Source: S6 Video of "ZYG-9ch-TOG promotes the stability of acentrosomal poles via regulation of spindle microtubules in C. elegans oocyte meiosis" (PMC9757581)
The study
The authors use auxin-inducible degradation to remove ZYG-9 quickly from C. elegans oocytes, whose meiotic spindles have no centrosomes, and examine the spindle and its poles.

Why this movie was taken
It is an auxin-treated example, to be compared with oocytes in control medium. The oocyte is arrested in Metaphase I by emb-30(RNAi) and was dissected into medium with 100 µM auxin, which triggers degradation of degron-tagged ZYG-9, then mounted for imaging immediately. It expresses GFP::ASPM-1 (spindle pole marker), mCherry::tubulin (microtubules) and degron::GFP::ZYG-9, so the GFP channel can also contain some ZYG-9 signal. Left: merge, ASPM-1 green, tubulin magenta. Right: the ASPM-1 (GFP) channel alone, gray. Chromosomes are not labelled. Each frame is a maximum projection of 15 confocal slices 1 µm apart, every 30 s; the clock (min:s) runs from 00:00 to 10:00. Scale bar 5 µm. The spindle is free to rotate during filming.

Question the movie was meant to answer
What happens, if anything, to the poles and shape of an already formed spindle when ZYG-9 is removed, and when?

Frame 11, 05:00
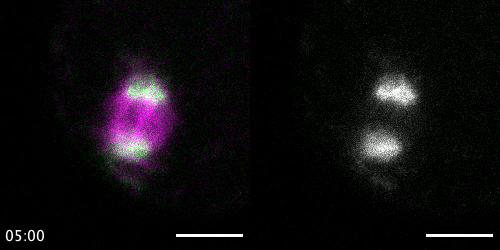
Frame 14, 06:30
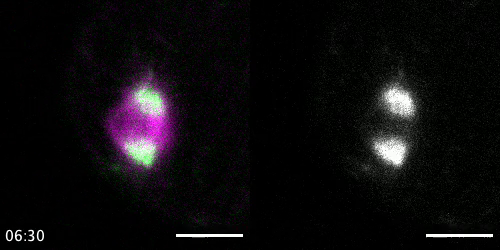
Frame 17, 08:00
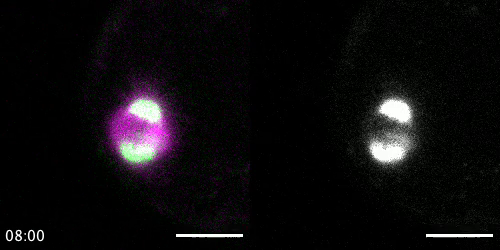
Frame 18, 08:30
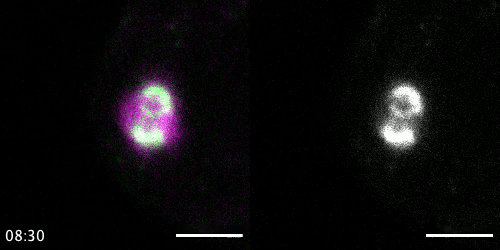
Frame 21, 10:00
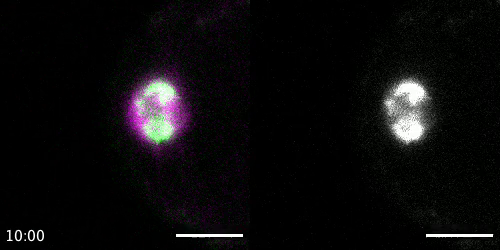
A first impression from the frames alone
One pole opens from a dense dome into a hollow ring, then into a crescent with a separate ASPM-1 focus. Seen: between 08:00 and 08:30 the filled ASPM-1 dome becomes a ring with a dim centre. The ring persists at 09:00, breaks into an outer crescent with a weak flank focus at 09:30, and leaves a brighter flank focus at 10:00. The spindle's outline hardly changes. Inference: minus-end groups may lose their links from the pole centre outward, so a pole fragments by hollowing before it splits, several minutes after cytoplasmic GFP began to fall. Main alternative: a broad annular pole is tipped toward the viewer. Persistence and progressive breakage favour real change but do not prove it.

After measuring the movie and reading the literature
Spindle pole looks hollow, perhaps seen nearly end-on
In one worm egg losing ZYG-9, one spindle pole changes on screen from a filled dome to a broken ring, but the spindle may be tipping towards the viewer, the same pole showed a brief gap earlier, and it had already shed a piece, so a centre-outward collapse is not shown.

The tests that would decide this, original z-stacks and control poles at the same tilt, cannot be run on these projections. The cause of the ring is therefore untested.

C. elegans oocyte spindles have no centrosomes; ASPM-1 marks where microtubule minus ends gather. The first reader saw one pole of a ZYG-9-depleted spindle open from a dome into a ring and then a crescent with a flank focus, and inferred hollowing from the centre before splitting.

The picture change is real, in one pole of one oocyte. From frame 18 the upper pole has an enclosed dim centre, 103 against a lowest rim of 127, which frame 17 lacks. It exceeds a noise simulation in 4 of 4 frames. The flank focus is already a rim peak at frame 19 and does not grow steadily: 194, 167, 198.

The inferred order fails. The same pole had a dim centre at 03:30, also above noise, which then refilled, and the authors mark a fragment leaving a pole of this oocyte at 05:30. Hollowing did not come before fragmentation.

Viewing angle is a serious confounder. As pole separation falls from 7.4 to 2.3 um at nearly constant width, tubulin length follows rigid tilt (rms 0.28 um) better than pure shortening (0.65 um), implying 65-71 degrees. In a model with chosen dimensions, a continuous cap shell sampled every 1 um can show such a dim centre, while a solid disc or dome cannot. Several measurements go against tilt alone: the implied angle is similar at frames 17 and 19, the lower pole does not open, tilt misses length by 0.4-0.5 um in some frames, and the paper measures real shortening. I put tilt at about 50% and a real late rearrangement at about 35%.

In other movies, the ordered sequence appears in 0 of 1 bipolar auxin example (S7), although gaps exceed noise in 10 of 10 S7 frames tested as it turns end-on. Control S5 has a shallow gap in 1 of 3 tested frames but never tips as far. S11, an auxin monopole judged intact, has gaps in 11 of 21 frames, without a noise test, and Fig 6E shows a ring-like ASPM-1 monopole without auxin. Gaps alone thus need not mean a pole is coming apart, though monopoles differ from bipolar poles.

The paper reports pole splitting and prints the 10:00 frame, but skips the ring. Related papers describe splitting, ectopic or splayed poles. What remains new is a few undescribed ring frames, most sensibly read as a known, patchy pole seen nearly face-on.

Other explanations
1) Real late rearrangement, the pole splitting or unfocusing into arcs (about 35%). For: above noise, four frames, one pole only, little change in implied tilt from frame 17 to 19, control poles nearly filled, fits the paper's fragmentation. Against: a similar gap at frame 8 refilled; S11 has gaps without reported disruption; no z-stack. Even if true, the centre-outward order is not shown.
2) ASPM-1 around a chromosome as the spindle collapses (about 12%). For: plausible hole size; tubulin also dips in the hole at frame 18 (178 against 199-201 around it). Against: the dip is small and smaller still at frame 19 (178 against 185); chromosomes are unlabelled, so untested.
3) Noise, clipping or display fault (about 3%). Against: noise null and panel agreement. Clipping can flatten a dome but cannot make a dim centre.
4) Pole partly leaving the z-range or movement during the stack (possible contributor). For: tubulin sum falls 654 -> 544 at frame 18 and 465 at frame 20. Against: ASPM-1 sum stays at 363-414. Not separable without z.

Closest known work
Nearest: PMC9757581 (source, opened): the same oocyte, with pole splitting and fragmentation after ZYG-9 removal. Left as new: only the undescribed ring frames in 1 pole. Its klp-18 monopoles show gapped or ring-like ASPM-1 judged intact.
PMC9851561 (passages read): fast zyg-9/tac-1 ts inactivation with GFP::ASPM-1; early foci split, but after metaphase upshift poles stay 'largely intact' with small ectopic poles. No hollow ring in passages read.
PMC8963883 (passages read): acute dynein removal gives splayed poles; different protein, no ring sequence in passages read.
PMC11398696 (passages read): ZYG-8 depletion gives fragmented or multiple ASPM-1 clusters; no hollow pole in passages read.
PMC7328010 (passages read): ZYG-9 in pole coalescence during assembly; no hollow pole in passages read.
PMC5614648 and PMC13455592: seen in search only, not opened.

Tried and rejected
Noise or clipping as the cause of the hole (rejected). Rigid tilt against pure shortening (tilt fits better; shortening with rounding not excluded). Chromosome exclusion by tubulin dip (weak, inconclusive). Geometry simulation (solid disc/dome do not fit, a cap shell can; only chosen dimensions tried). Automated pole pairing in S7 is unreliable at frames 8-9 and once its poles overlap, so those separations were not used. S4 was opened as an end-on control but has no ASPM-1. The S11 gaps were measured without a noise null.

